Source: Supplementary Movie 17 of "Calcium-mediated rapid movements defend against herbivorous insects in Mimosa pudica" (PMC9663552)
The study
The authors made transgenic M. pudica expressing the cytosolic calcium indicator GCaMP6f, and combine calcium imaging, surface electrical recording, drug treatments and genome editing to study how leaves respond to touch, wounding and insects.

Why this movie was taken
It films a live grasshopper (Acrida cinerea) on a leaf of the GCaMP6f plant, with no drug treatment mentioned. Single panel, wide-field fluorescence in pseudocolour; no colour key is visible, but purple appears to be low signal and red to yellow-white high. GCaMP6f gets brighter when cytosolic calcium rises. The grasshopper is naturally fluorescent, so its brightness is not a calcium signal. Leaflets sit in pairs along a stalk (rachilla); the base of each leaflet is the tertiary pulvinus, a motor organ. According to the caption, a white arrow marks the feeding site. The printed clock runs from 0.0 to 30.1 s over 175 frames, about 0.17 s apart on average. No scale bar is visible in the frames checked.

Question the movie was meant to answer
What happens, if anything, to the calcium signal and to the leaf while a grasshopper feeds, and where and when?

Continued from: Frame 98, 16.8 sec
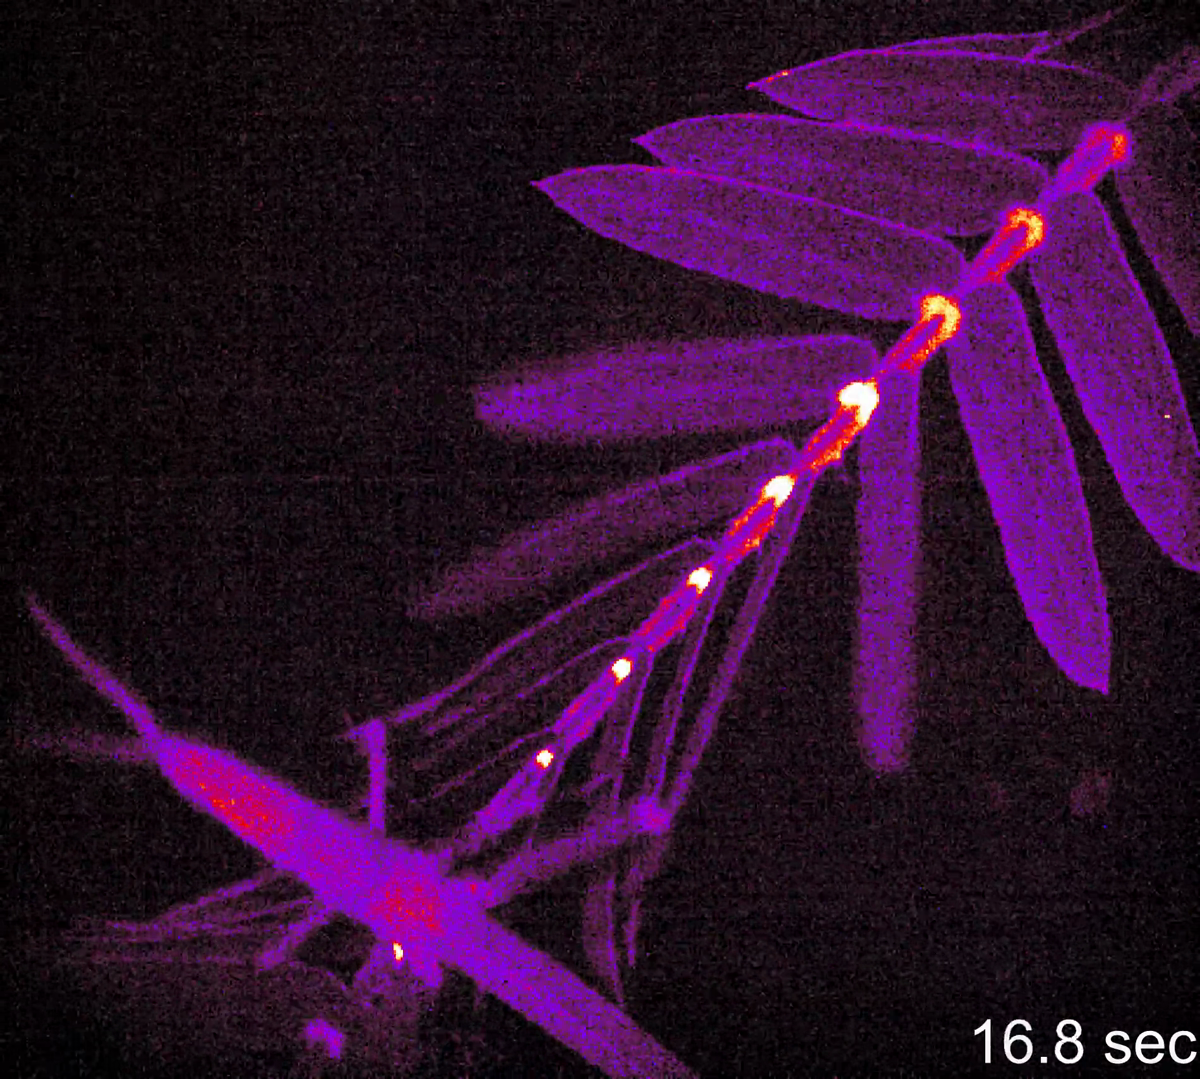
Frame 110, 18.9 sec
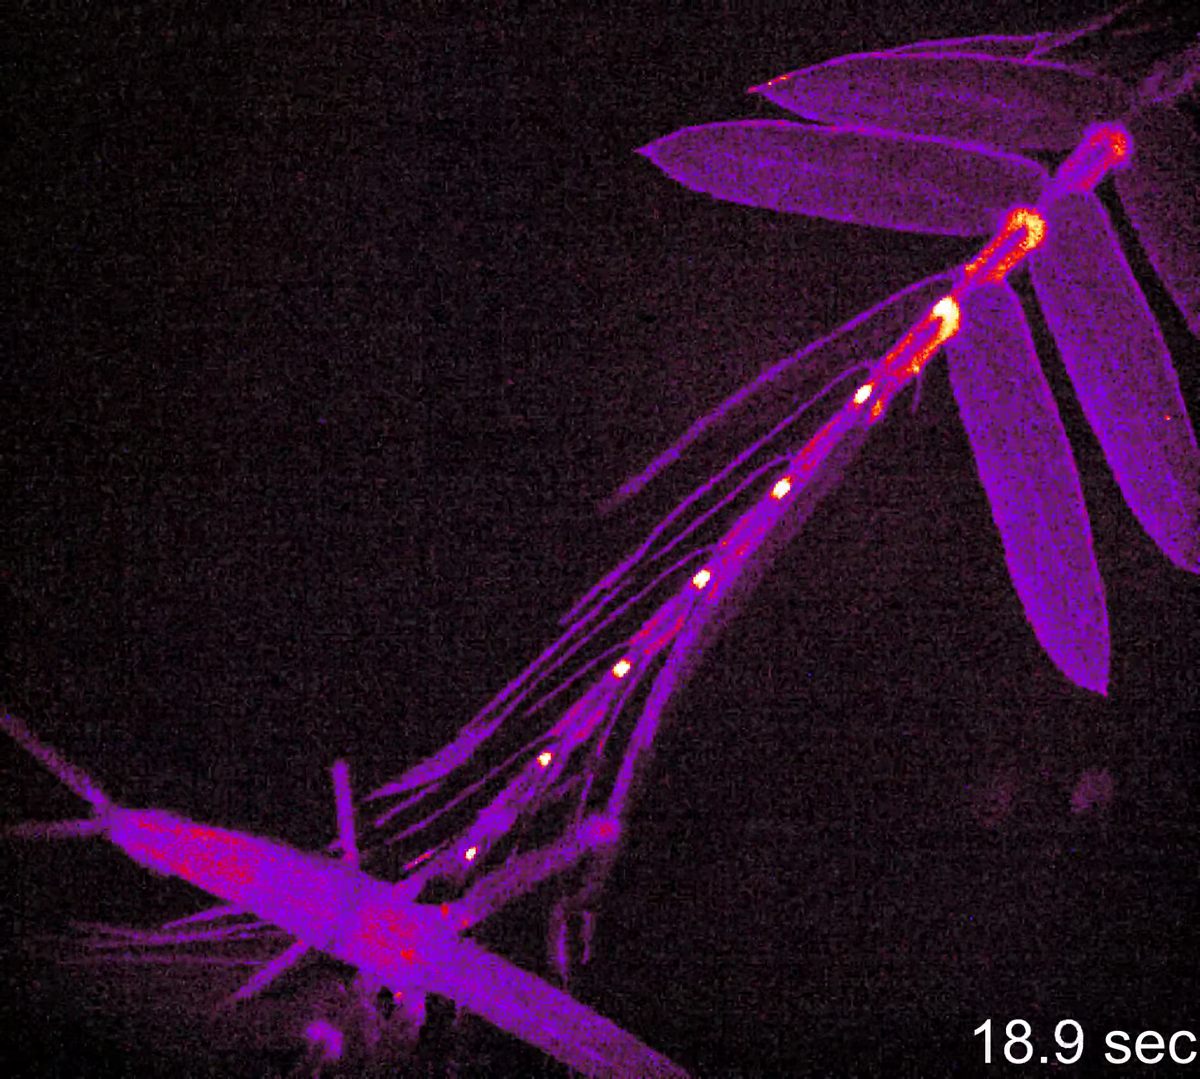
The relay is faltering: it reaches one more pulvinus, recruits only one leaflet of that pair, and then stalls. That pulvinus begins to brighten at 17.2 s and flares fully at 17.3 s, a step of about 1 s instead of 0.5-0.7 s. The split is already present in calcium. The full flare fills only the half of the crescent serving the leaflet on the side of the insect's head, while the half serving its partner brightens only a little, mostly where the two meet. The first leaflet starts lifting within about 0.2 s and is still swinging at 18.9 s; its partner stays flat.

The exposed rachilla beyond this pulvinus brightens weakly from about 17.7 s, yet the pulvinus at its far end does not flare and its leaflets stay open. Excitation therefore seems to travel a little farther than it can recruit motor cells. Slowing before failure suggests it fell toward threshold, perhaps because a depolarising current or wound-derived activator declined with distance. Sparing distant leaflets would keep them open for photosynthesis.

By 18.9 s the shifting body uncovers the pulvinus of the bitten leaflet, already brilliant. It was probably activated earlier, out of sight, and its calcium remains high.

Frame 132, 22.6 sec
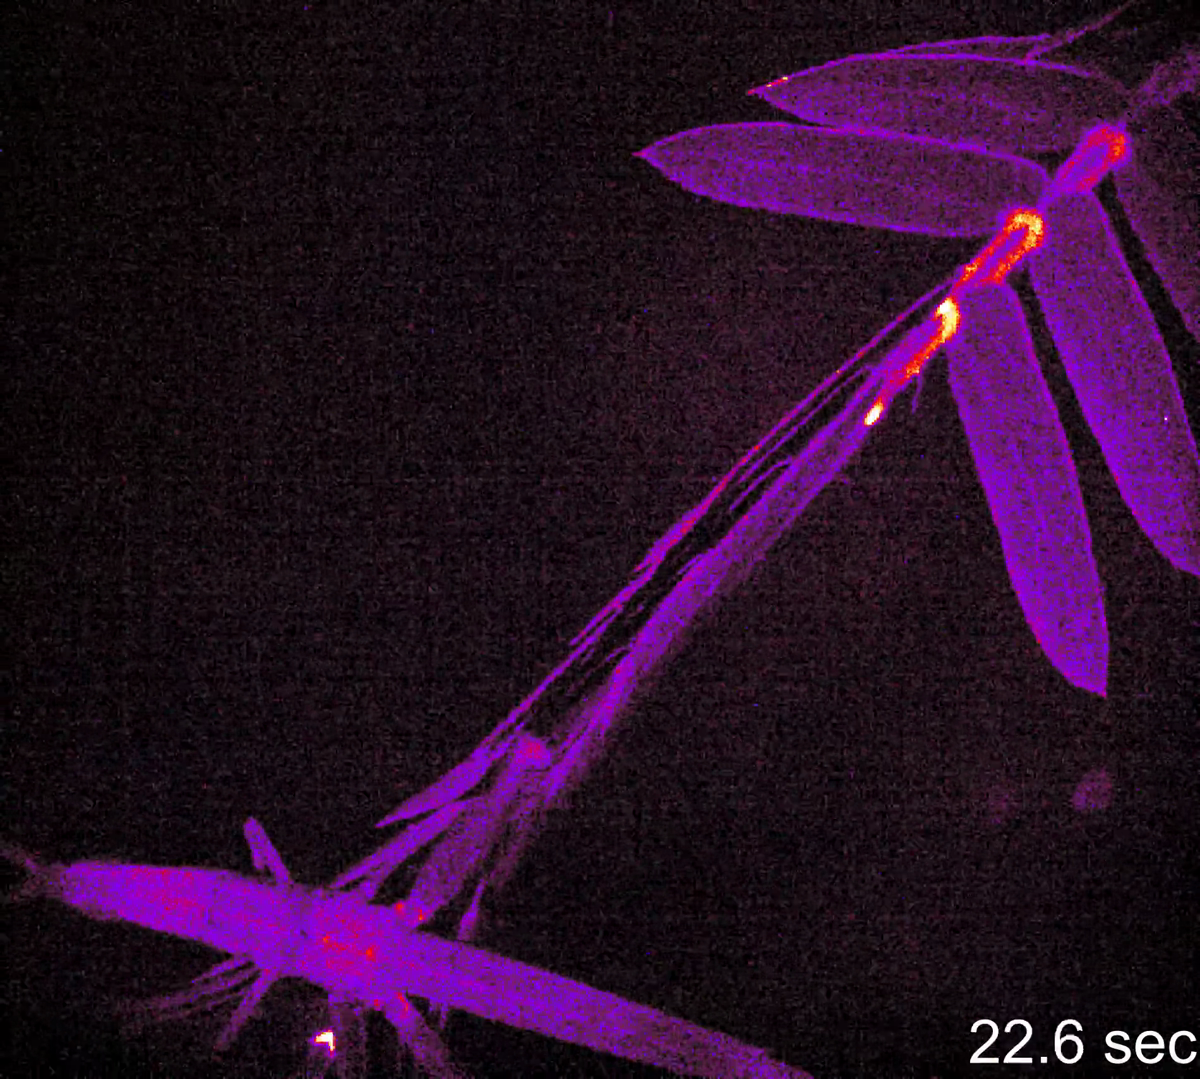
The leaf has stopped spreading the alarm away from the insect, but a new pulvinus fires on the insect's other side. More than 5 s after the relay's last flare, the next pulvinus away from the insect has still not flared and the unrecruited partner leaflet is still flat, so this looks like failed conduction rather than a long delay. The recruited leaflet keeps swinging toward the rachilla until about 20.7 s, so a brief trigger starts a much slower turgor change.

Beyond the insect, a pulvinus that had sat in view as a dim crescent is still dim at 20.6 s and brilliant at 20.7 s. One half lights first, both by 20.9 s, and its leaflet then folds. Because it was exposed throughout, this is a new calcium rise, almost 7 s after its neighbour fired. Slow conduction, fresh damage or contact could explain it; the insect's legs and body had shifted between about 19.6 and 20.4 s.

Among the folded leaflets, bright pulvini disappear between about 19.9 and 22 s, some farther from the insect before nearer ones that fired earlier. Simple recovery would predict the reverse. Closing bases and the sweeping leg probably hide them; half of another pulvinus comes back into view, still bright, as its leaflets settle.

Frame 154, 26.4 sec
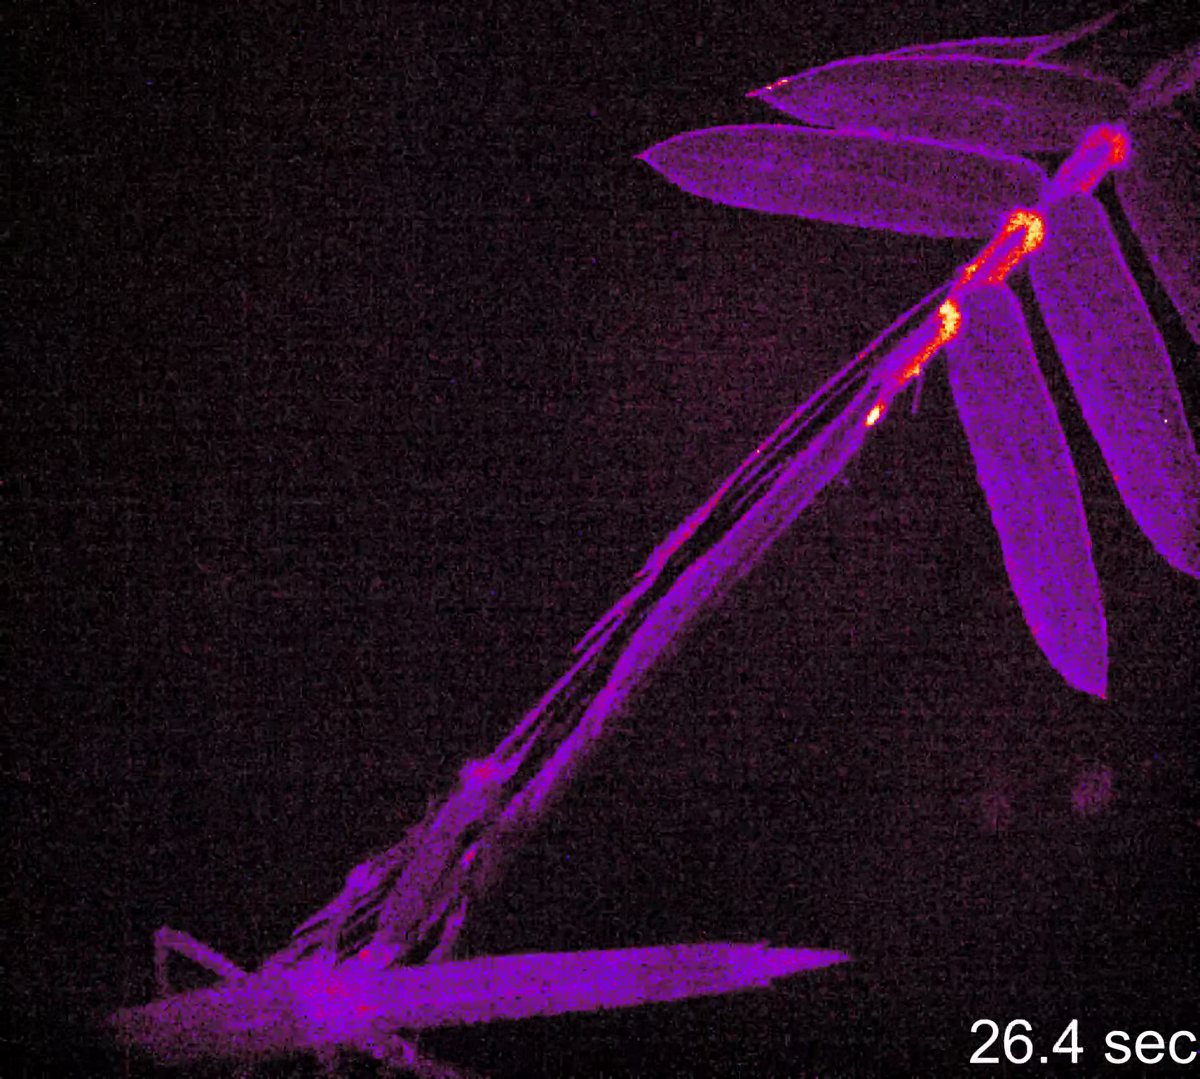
The leaf is now holding its new posture: recruited leaflets stay folded, distant ones stay open, and no further pulvinus fires. The relay has been stalled for about 9 s, and the unrecruited partner at its end is still flat, strengthening the case for failed conduction. The last pulvinus of the relay, partly still in view, has dimmed almost to its brightness before the flare. This is probably calcium being cleared over several seconds, although the closed leaflet base hides part of the half that fired.

From about 25 s the grasshopper swings its abdomen and head around, dragging its hind leg along the folded leaflets. Those leaflets are displaced mechanically, without a visible new calcium rise. The recently fired tissue may be refractory, or the new contact too weak to restart the relay. The folded leaflets show no reopening although calcium seems to be falling, as expected if motor cells must pump ions back in and regain water, which is slower than the fold itself.

The brilliant pulvinus beyond the insect stays in place while the body begins to turn. It vanishes by 25.8 s as body and legs sweep over it, so that loss cannot be read as calcium recovery.

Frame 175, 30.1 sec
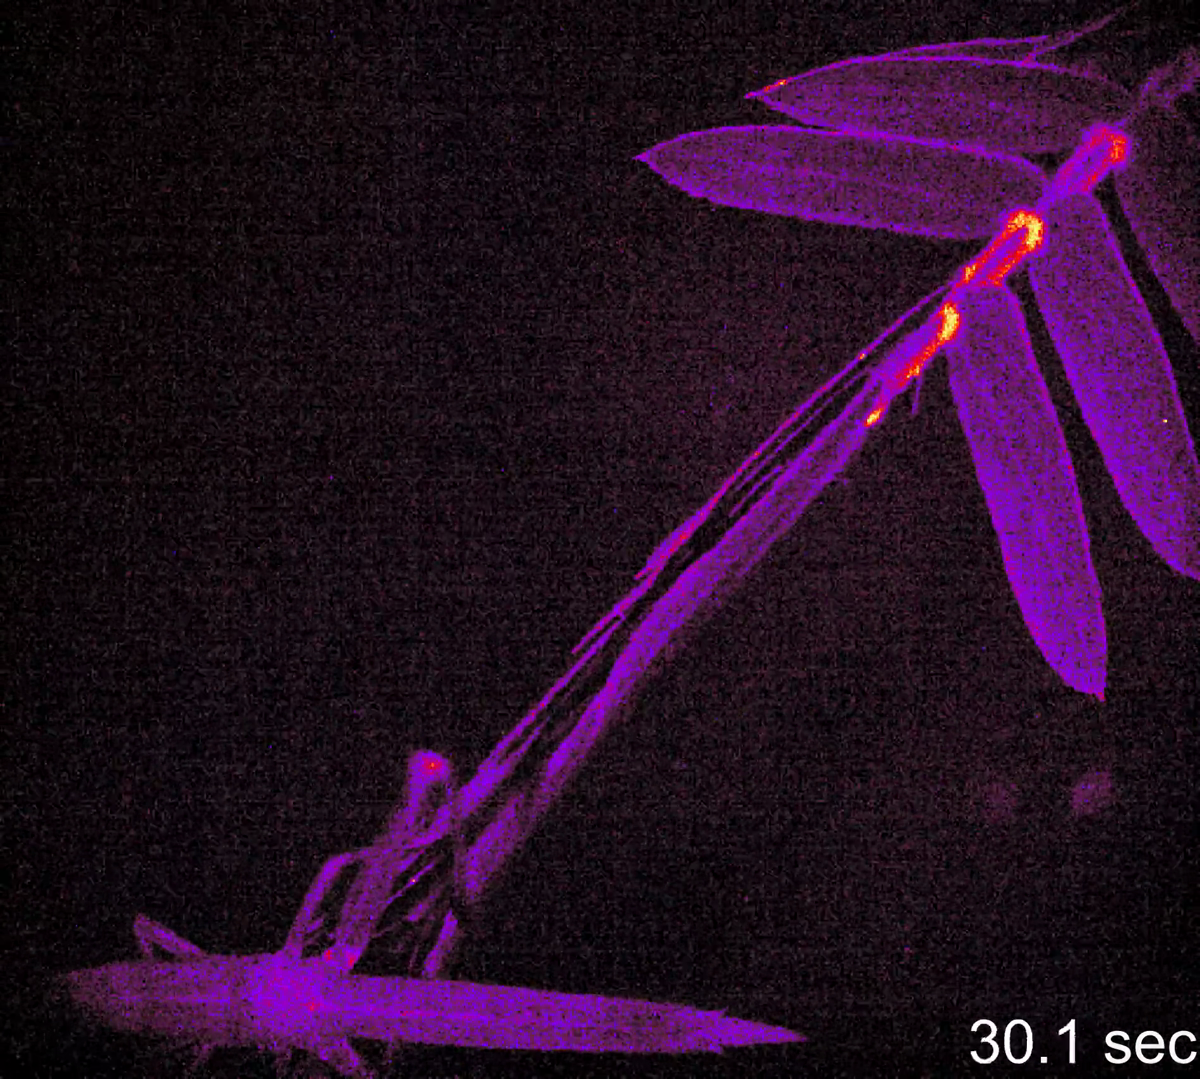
The leaf ends the movie holding a partial defensive posture: leaflets near the grasshopper stay folded, distant ones stay open, and no further pulvinus fires. More than 12 s after the relay's last flare, the partner leaflet at its end is still flat, which makes a mere delay very unlikely.

The grasshopper finishes its turn between 27.0 and 28.3 s, then sits nearly still. Its hind leg bends the nearby folded leaflets and shifts their tips, but no new calcium front follows, so this tissue is probably refractory or too weakly stimulated. The bright spot on the leg is insect fluorescence, because it moves with the knee.

The last visible bright pulvinus among the folded leaflet bases shrinks and dims by 30.1 s, while the crescent of the nearest unfired pulvinus keeps its brightness. This is probably calcium recovery more than 13 s after firing, although slow covering by the leaflet base could contribute. The leaflets stay closed meanwhile, so the posture outlasts the strongest calcium signal.

Overall, calcium rose in pulvini just before their leaflets folded, along a limited stretch of rachilla centred on the bitten leaflet. Feeding probably triggered this, although the hidden bite leaves contact possible.

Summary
Each Mimosa leaflet is held open by turgor in the motor cells of its tertiary pulvinus. In other work, excitation lets these cells lose ions and water, folding the leaflet. The leaf stayed quiet while the grasshopper walked across it, and for several seconds after feeding was marked on one leaflet (5.0-7.6 s). That leaflet tilted first, from about 11.8 s. GCaMP6f then flared in the pulvini on either side of its hidden base, at 13.7 and 13.9 s. Away from the insect, probably toward the rachilla base, pulvini fired in sequence at about 14.4, 15.1, 15.8, 16.3 and 17.3 s, with a weak rise in the rachilla between them. Where timing was clear, leaflets started lifting about 0.2 s after their pulvinus flared, then closed over seconds, consistent with calcium triggering slower turgor loss. The last pulvinus flared fully in only one half, only that leaflet folded, and the relay stopped. On the insect's other side one more pulvinus fired at 20.7 s. Through 30.1 s the recruited leaflets in view stayed folded and distant ones open, limiting the lost light capture.

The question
The movie answers most of it. Cytosolic calcium rises in one tertiary pulvinus after another along the rachilla, and each rise whose leaflets are in clear view comes just before they fold. The frames at 13.7-14.9, 15.1-16.0, 16.3-16.8 and 17.3-17.5 s show this. Frames at 22.6 and 30.1 s show where spread stopped on one side. The response is centred on the bitten leaflet, which makes the bite the likely trigger. It is not proved: the head hid the wound, no rise was seen there, and a leg was replanted just before the first tilt. The delay of almost 9 s does not argue against the bite. In the companion grasshopper movie the insect stays nearly still, and the first flare follows the feeding mark by about 10 s; in a scissors-cut leaflet, calcium takes about 17 s to travel the midrib. With no drug or mutant here, calcium's necessity for movement is untested in this movie.

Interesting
First, the final pair split in calcium as well as in movement: one half of the pulvinus flared and its leaflet folded, while the other half rose only slightly and its leaflet stayed flat for over 12 s. Excitation may have fallen near threshold. I am confident of the split, less so of the cause. The companion movie, apparently of the same leaf later, shows the silent half flaring after its own leaflet is bitten, so it could still respond. Recording both pulvini electrically during graded wounds would test it.

Second, beyond the insect, a pulvinus that stayed dim and in view through 20.6 s flared at 20.7 s, almost 7 s after its neighbour on that side. The rise is real. It could be slow conduction toward the tip, contact or a second injury. A single controlled cut, imaged in both directions without an insect, would separate these.

Third, the exposed rachilla brightened weakly just before the next pulvinus flared, and also beyond the last one, where no further pulvinus fired. Calcium may therefore travel in the rachilla and outrun its power to trigger motor cells. I am moderately sure, because lifting leaflets may uncover some rachilla. Rachilla electrodes with deep-tissue GCaMP imaging would test it.

